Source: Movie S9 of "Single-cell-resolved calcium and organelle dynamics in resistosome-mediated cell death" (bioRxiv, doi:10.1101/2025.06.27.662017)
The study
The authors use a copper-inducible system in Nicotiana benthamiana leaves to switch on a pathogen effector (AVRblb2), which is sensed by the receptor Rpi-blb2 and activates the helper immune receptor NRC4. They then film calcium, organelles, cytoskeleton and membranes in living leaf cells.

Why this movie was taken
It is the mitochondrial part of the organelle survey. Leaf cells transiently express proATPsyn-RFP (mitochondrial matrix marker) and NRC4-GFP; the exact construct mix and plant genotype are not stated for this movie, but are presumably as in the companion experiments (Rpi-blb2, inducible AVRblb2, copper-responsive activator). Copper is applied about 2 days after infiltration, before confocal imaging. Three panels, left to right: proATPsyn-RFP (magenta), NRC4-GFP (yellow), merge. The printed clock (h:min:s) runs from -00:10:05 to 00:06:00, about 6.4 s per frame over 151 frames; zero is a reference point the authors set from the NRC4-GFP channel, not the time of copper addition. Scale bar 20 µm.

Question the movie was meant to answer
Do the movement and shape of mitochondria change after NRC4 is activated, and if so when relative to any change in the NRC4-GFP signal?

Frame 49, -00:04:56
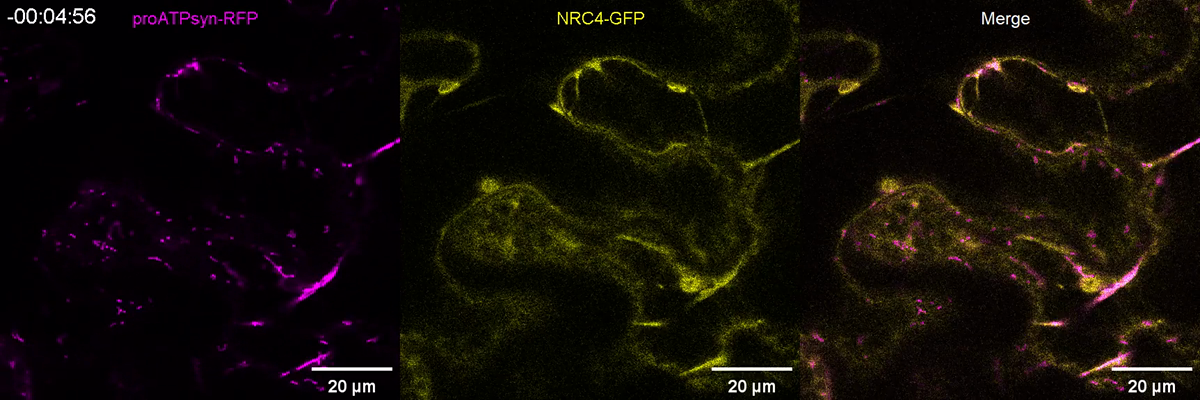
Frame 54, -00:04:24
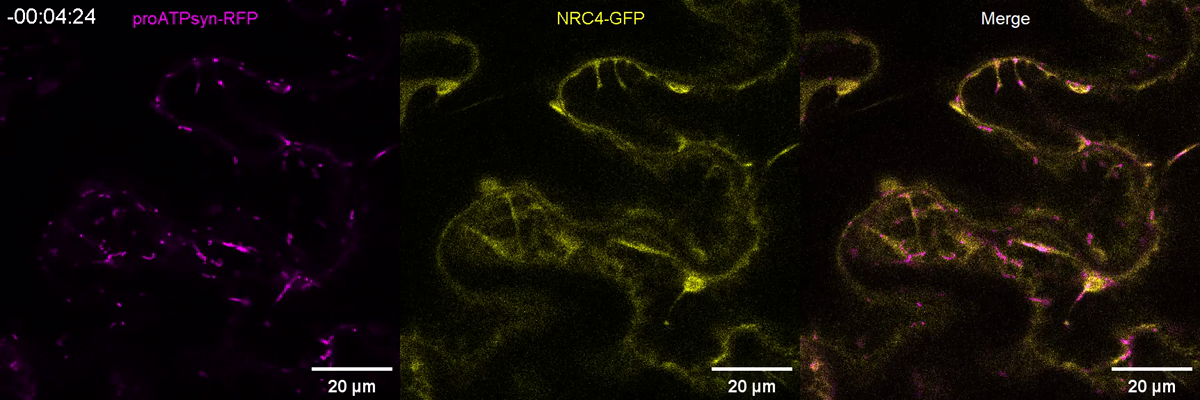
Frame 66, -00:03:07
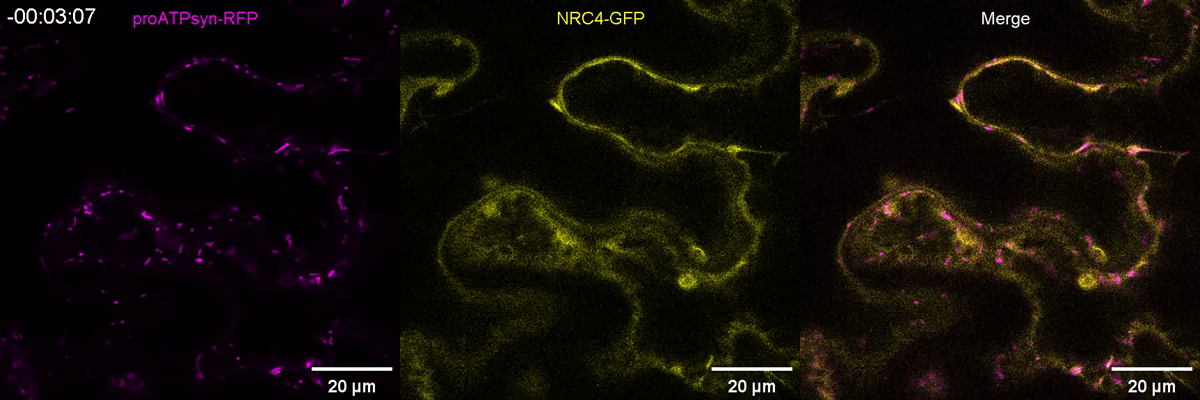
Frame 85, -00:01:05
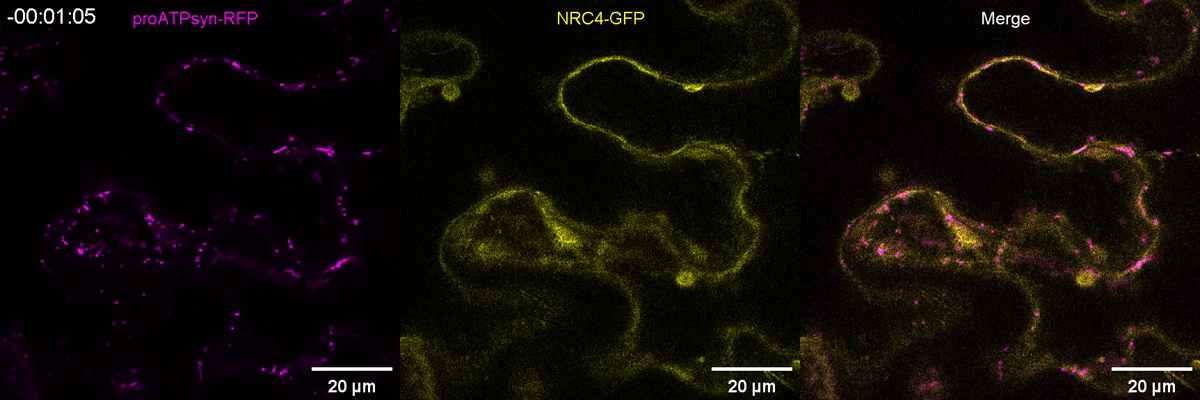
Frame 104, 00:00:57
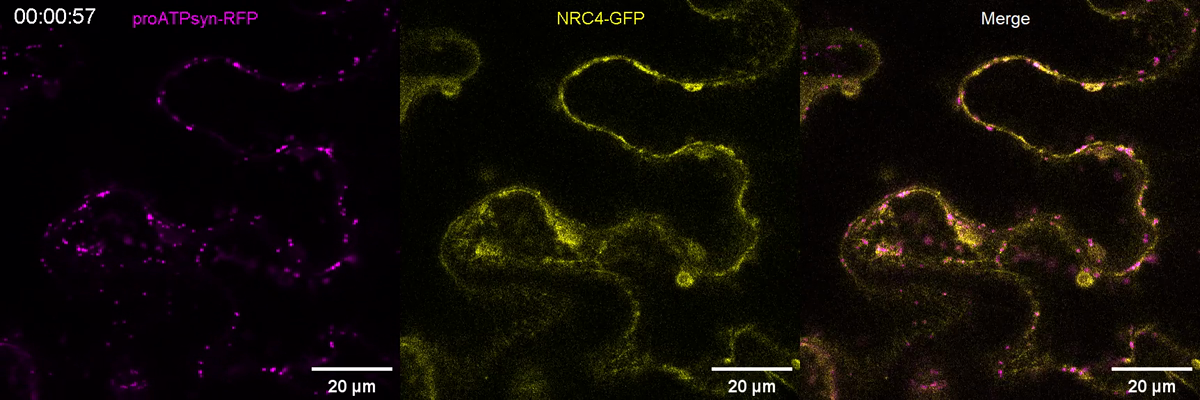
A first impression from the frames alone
Mitochondrial transport stops one to two minutes before NRC4 visibly beads. Seen: mitochondria regroup between frames up to about -3:07, hold their places everywhere in view by about -2:35, and never recover. The NRC4 outline is still smooth then and becomes progressively beaded only from about -1:00. Known: high calcium inhibits tobacco myosin XI in vitro. Inference: channel activity by resistosomes too few or too small to resolve may already be stopping the motors, so visible puncta would be a late marker of activation. ATP loss, actin failure or imaging stress could also stop traffic.

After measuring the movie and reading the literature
Mitochondria freeze minutes before NRC4 visibly clumps
In one film of dying leaf cells, mitochondria stop moving about two minutes before the immune receptor NRC4 measurably gathers into dots, at about the time NRC4 brightens along the cell edge; the paper itself already reports this order of events.

What is not tested comes first: no movie opened shows organelles and calcium in the same cell, and this one has no cytosolic marker or uninduced control. The cause of the stop is inference.

What is seen: mitochondria stream until about three minutes before the authors' time zero, then stop within about half a minute and do not restart. Panel correlation climbs from about 0.6-0.75 to 0.98 between frames 66 and 71 and stays there; all three regions measured arrest. Repeated frames, saturation and in-plane drift do not explain it.

Beading comes later, but I could date it in only one of the three regions: the upper lobe, where granularity passes 3 SD at -0.64 min, about two minutes after the stop. The right rim crosses only at +4.6 min and the left lobe never does so steadily.

The first reader's account needs one correction. NRC4 is already changing when traffic stops: its rim ratio steps up within half a minute of arrest in two of three regions. In the third the ratio steps late, though rim brightness rises on time. Cytoplasm settling into the cortex could contribute.

Other movies agree in part. Golgi in S8 freeze in three of three beading cells, but the centre cell stirs a little later, and a lead over beading is visible in one cell only. That lead looks shorter than the 2-3 minutes in the text. S7 endosomes slow gradually, and actin in S11 slows near zero, though one S11 region with rising NRC4 granularity partly resumes. The NRC4-3A mutant in S2 forms puncta with no abrupt stop in cytosolic movement. One S8 neighbour without clear beads slows for about a minute and resumes, and S7 neighbours never change, which argues against light damage.

The source paper reports the finding. Its text gives arrest 2-3 min before puncta, Fig. 4C plots it from this movie and S6B shows the field; it also argues that resistosomes are active before puncta are detectable, because membrane enrichment coincides with calcium onset. Naming myosin XI is the only addition, and nothing here separates motor inhibition from actin failure or ATP loss. Mitochondrial arrest ahead of later steps of plant cell death was known elsewhere.

Verdict: observation real in this one movie; sequence supported mainly by the authors' own calcium data; mechanism untested; already in the paper. Interest low.

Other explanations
None of the first three can be separated with these movies.
1) Actin failure downstream of calcium (about 35 % as proximate step). For: actin movement slows between about -1 and 0 min in S11; authors propose calcium-triggered depolymerisation. Against: text puts actin anisotropy loss 0.5-1 min before puncta, later than the mitochondrial stop; different cells, so not decisive.
2) Direct calcium inhibition of myosin XI (about 40 %, not exclusive of 1). For: known in vitro effect (established knowledge; a review I opened cites it). Against: no motor data here; I saw no mention of myosin in the passages read.
3) ATP loss (about 15 %). For: mitochondria round up. Against: rounding mainly follows arrest (Fig 4E). No ATP data.
4) Imaging stress (about 5 %). Against: 1 neighbouring S8 cell under the same laser resumes movement after a brief slowdown; the non-beading lower cells of S7 show no change, and S2 never arrests in 64 min. No uninduced S9 control was available.
5) Focus shift or duplicated frames (under 2 %): checks.

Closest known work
Nearest of all: the source preprint (10.1101/2025.06.27.662017, read in passages): same movie, same observation, same 'active before visible puncta' inference. Left as new: only the naming of myosin XI, which is untested.
Nearest other paper opened: PMC3118178, developmental cell death in lace plant: mitochondria aggregate, stop, then lose membrane potential; it cites mitochondrial arrest in several induced plant cell deaths. Same: arrest before later death steps. Differs: no receptor, aggregation first.
PMC3437519 (opened): myosin XI review, calmodulin light chains, cites work on calcium altering plant myosin XI. Differs: no cell death.
PMC10410763 (abstract opening only): NRG1 helper receptors form calcium channels; no organelle timing in the abstract. PMC11467418 (abstract opening only): an NLR causing death at the vacuole.

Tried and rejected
Duplicated frames, saturation, in-plane drift: rejected as causes. Arrest wave across the field: not claimed; tile spread is small and sparse tiles unreliable. Beading onset on right rim and left lobe: could not be dated. S7 endosomes: correlation already about 0.9 before arrest, only a gradual rise to 0.99. S6 motility: measure too insensitive. S8 centre cell is not perfectly still: correlation dips to about 0.76-0.9 around +6.5 to +9 min and falls at the very end, and its granularity is high throughout so its beading cannot be dated. S11 bottom-left region: granularity rises to 19 at +3.8 min yet movement partly resumes after about +4.5 min, which goes against 'arrest is always permanent in beading cells', though the region may hold several cells. S11 bottom-right granularity is contaminated by the scale bar.

